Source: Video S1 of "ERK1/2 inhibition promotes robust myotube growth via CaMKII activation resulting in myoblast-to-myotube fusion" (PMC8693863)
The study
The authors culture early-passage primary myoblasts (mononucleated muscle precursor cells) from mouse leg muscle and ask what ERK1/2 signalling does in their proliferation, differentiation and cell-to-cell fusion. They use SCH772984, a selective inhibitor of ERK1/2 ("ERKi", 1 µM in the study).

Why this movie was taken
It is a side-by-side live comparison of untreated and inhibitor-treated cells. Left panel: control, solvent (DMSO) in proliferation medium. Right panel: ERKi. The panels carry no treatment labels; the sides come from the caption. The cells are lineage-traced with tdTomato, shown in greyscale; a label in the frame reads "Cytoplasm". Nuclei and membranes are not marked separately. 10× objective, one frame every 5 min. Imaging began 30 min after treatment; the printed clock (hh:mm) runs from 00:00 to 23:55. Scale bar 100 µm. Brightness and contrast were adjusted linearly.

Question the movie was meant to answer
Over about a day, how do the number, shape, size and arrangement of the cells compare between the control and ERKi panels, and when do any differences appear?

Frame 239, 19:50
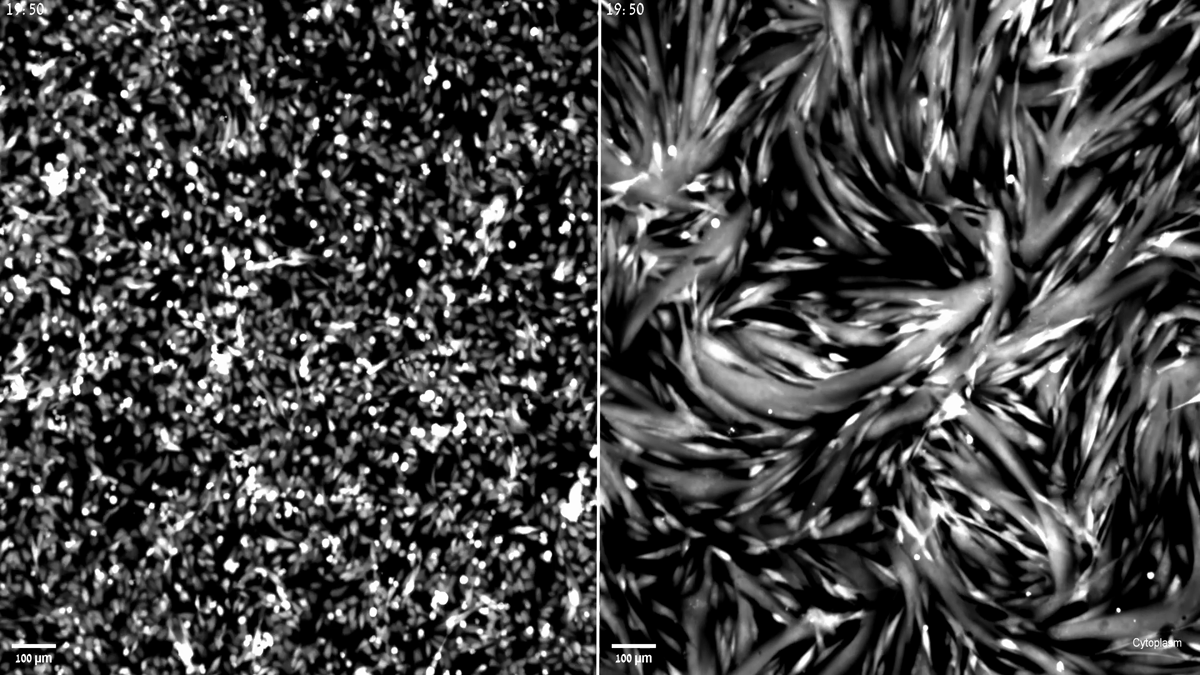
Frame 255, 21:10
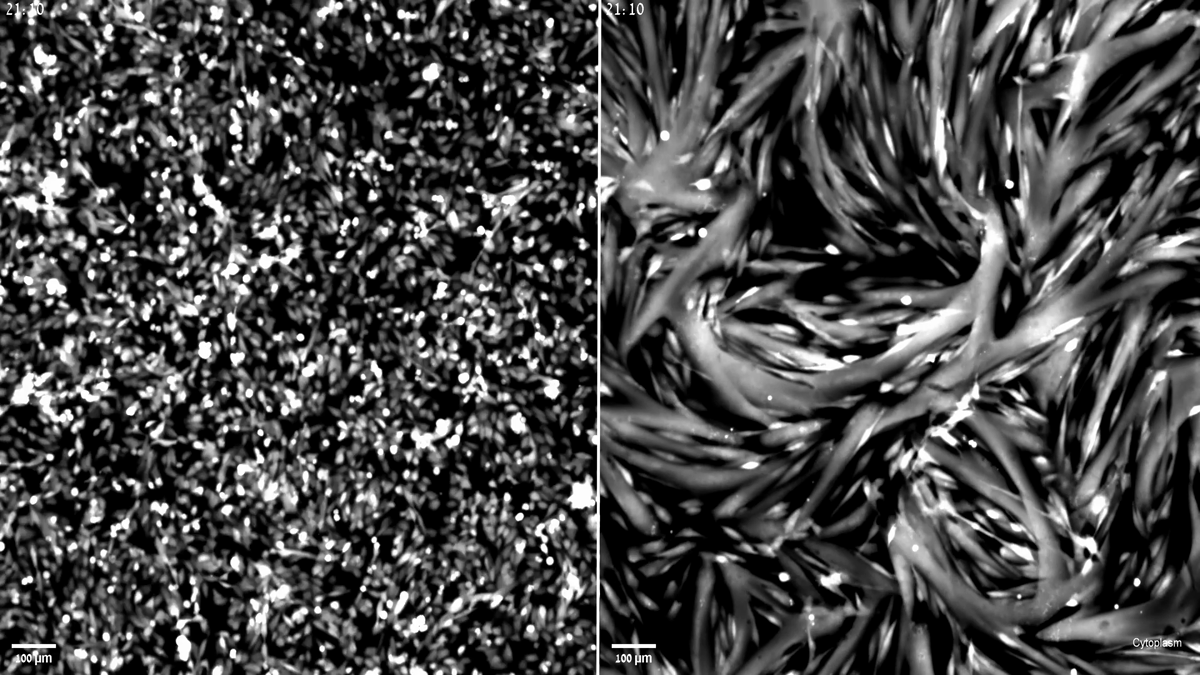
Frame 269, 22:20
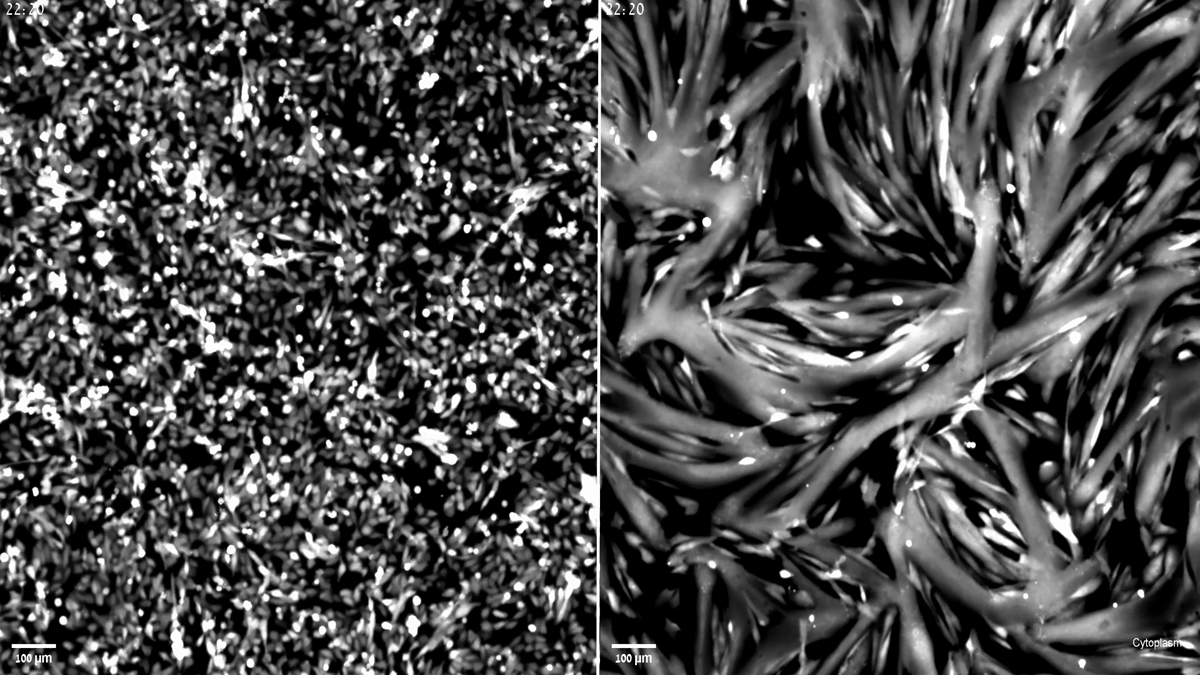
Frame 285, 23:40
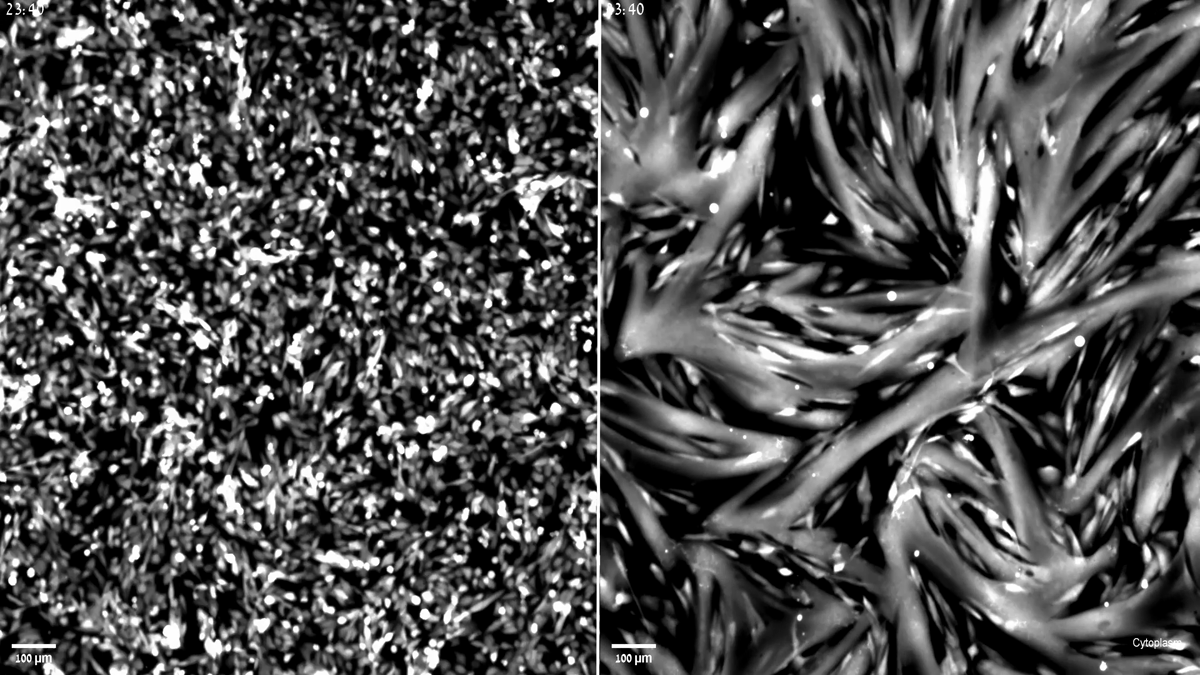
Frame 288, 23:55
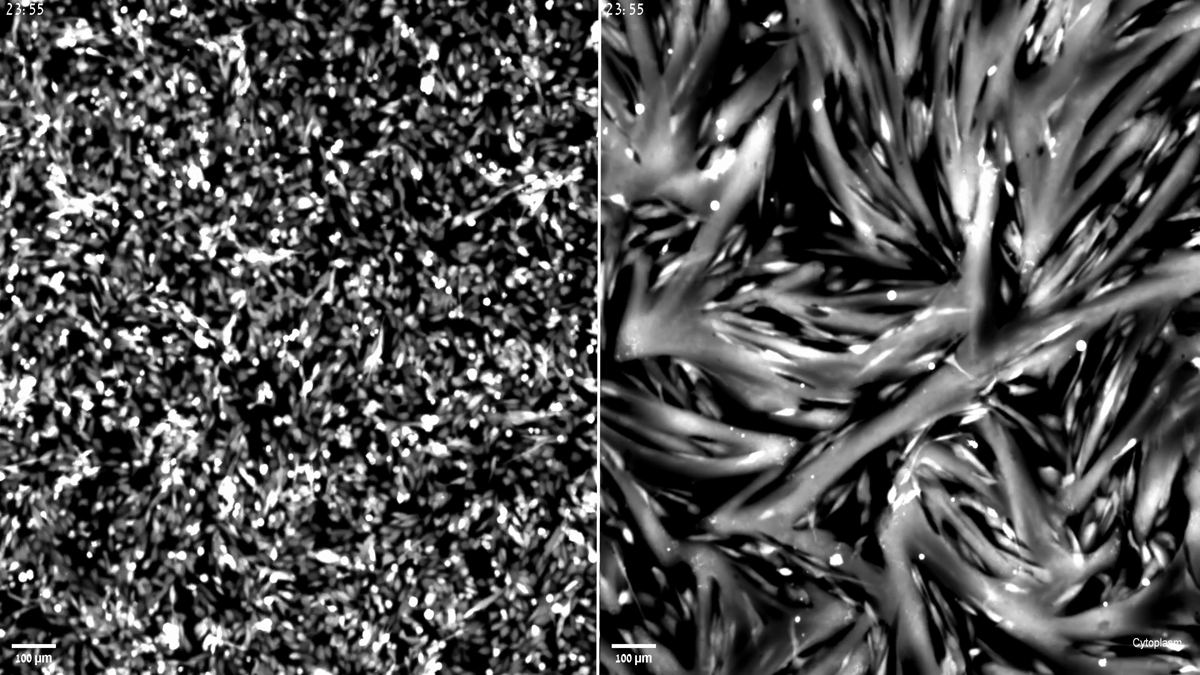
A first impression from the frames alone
A bright strand docks on the free end of a myotube for about two hours, then broadens as the tube's end brightens. Seen: around 20:25 to 21:10 a thin bright strand reaches the blunt free end of the hooked tube. It stays in contact through 22:30, then between about 23:10 and 23:40 it spreads into a broader, diffuse bright body lying along the tube while the tube's upper part becomes clearly brighter than its base. Inference: this may be one of the few traceable end-on fusion events, with prolonged docking before cytoplasm is shared. The brightness gradient lasts at least from 23:40 to 23:55 and perhaps 45 minutes. A freely diffusing protein should even out over such distances within roughly tens of minutes, so the gradient may instead report thickness, continued supply, a barrier or overlap. The notes do not describe this event.

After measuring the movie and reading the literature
Touching muscle tubes part; tip fusion not shown
In one spot of a dish of fusing muscle cells, one tube's tip touched the end of another for about an hour and a half to two hours, a dark gap then opened between them, and both ends brightened later without visible proof that they had fused.

The claim was that a bright strand docks on a myotube's free end for about two hours and then shares its cytoplasm. The decisive tests, a membrane or second colour, z-stacks and an unclipped mass balance, cannot be run on this movie, so fusion cannot be excluded. This is one contact in one movie, and it was seen in none of the sampled frames of five others.

The strand is the tapered end of a neighbouring myotube. It reaches the hooked tube's free end at about 20:30-21:05 and stays to about 22:20, so the docking is real. At frames 270-272 a dark notch opens: the darkest pixel on one row drops from 180 to 29 to 13, and the cleft deepens higher up by frame 282, leaving a spike and debris. The brightening comes after this.

The tube's late brightening begins at its far tip. Between frames 276 and 281 the distal part gains 60 grey levels and the contact level 5, though the contact level was near the ceiling. A saturated rod-like cell lying on the strand loses its outline from frame 273, going from 316 saturated pixels to none in 50 minutes while the lower strand brightens. Its merging with the strand, the kind of fusion the paper describes, is an inference. The tube's end was near-saturated before docking, so its brightness is not evidence of transfer by itself.

Some measurements go the other way. Rod and lower strand together lose signal (488 to 419) while the tube end gains (347 to 385). A bridge thickens in the last five frames and the cleft partly refills. Clipping and cells crossing box edges prevent a balance, but these keep fusion possible, at about 0.12 by frame 283 and about 0.15 for later reconnection.

The step along the tube is genuine, stays in place for two hours, is constant in height to frame 276 and then grows from 70 to 103 levels. With coefficients of 2-30 um2/s quoted for myotubes, a 70 um step in a free protein should relax within roughly minutes to 20 minutes (calculation). Thickness, overlap, rounding or lifting fit better; none was tested directly. In Video S4, real transfer takes a few minutes; no such step is seen at the contact here.

The source text, Figures 1-2 and supplement legends do not discuss this event; supplementary figure images and Figures 3-7 were not viewed. What remains is one touch-and-part contact of uncertain outcome, of low interest.

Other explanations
(a) End-on fusion after long docking, by frame 283. For: long contact; both ends brighten in the same half hour; rod plus strand fall 488 to 419 while the tube end rises 347 to 385; a spike links them. Against: gap opens first; distal-first brightening; no step at contact. In the positive control, Video S4, receiving-cell signal goes 4, 39, 63, 74 in consecutive 2-min frames. About 0.12.
(b) Late reconnection through the granular bridge, frames 284-288. For: bridge above 200. Against: debris and saturation; movie ends. Not testable; about 0.15.
(c) Another bright cell at the tip fused with the tube. For: distal-first brightening and net gain. Against: the obvious candidate is still bright and separate at frame 288. About 0.2.
(d) Focus or lifting contributes. For: base blurs and falls 165 to 108. Against: does not explain the rod's loss. About 0.3.
(e) A diffusion barrier inside a continuous tube. For: step persists 2 h. Against: thickness or overlap looks the same. About 0.07.
These overlap and need not sum to one.

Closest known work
PMC8693863 (opened, passages; source and nearest): myoblast-to-myotube fusion at a protrusion with rapid cytoplasm transfer. Same culture and same class as the probable rod-strand merging. Left as new: only one touch-and-part contact between two tube ends, n=1, of uncertain outcome.
PMC11651650 (opened, passages): spread of titin after fusion; quotes diffusion in myotubes of 30 um2/s (9.5 kDa) to 2 um2/s (150 kDa). Bears on the gradient, not on tube ends.
PMC13594122 (opened with a keyword search; one passage returned): fusion biased to compressive stress near defects in primary myoblast cultures; no hits for the tip or tube-tube terms used.
PMC11999735, PMC12897884: not opened, search openings only.

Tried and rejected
Row-by-row width tracking failed where the strand touches the tube (jumps to 35-50 px); only y=195-215 was used. The mass balance between strand and tube runs towards transfer but is not decisive because of clipping and cells leaving the boxes; it is reported as counter-evidence. Axial step fits before frame 260 failed as the tube was still moving. My earlier wording that the step steepens throughout two hours was wrong: it is flat to frame 276, then grows. Searches found no paper on end-on docking of myotubes; they cover titles and abstracts only.

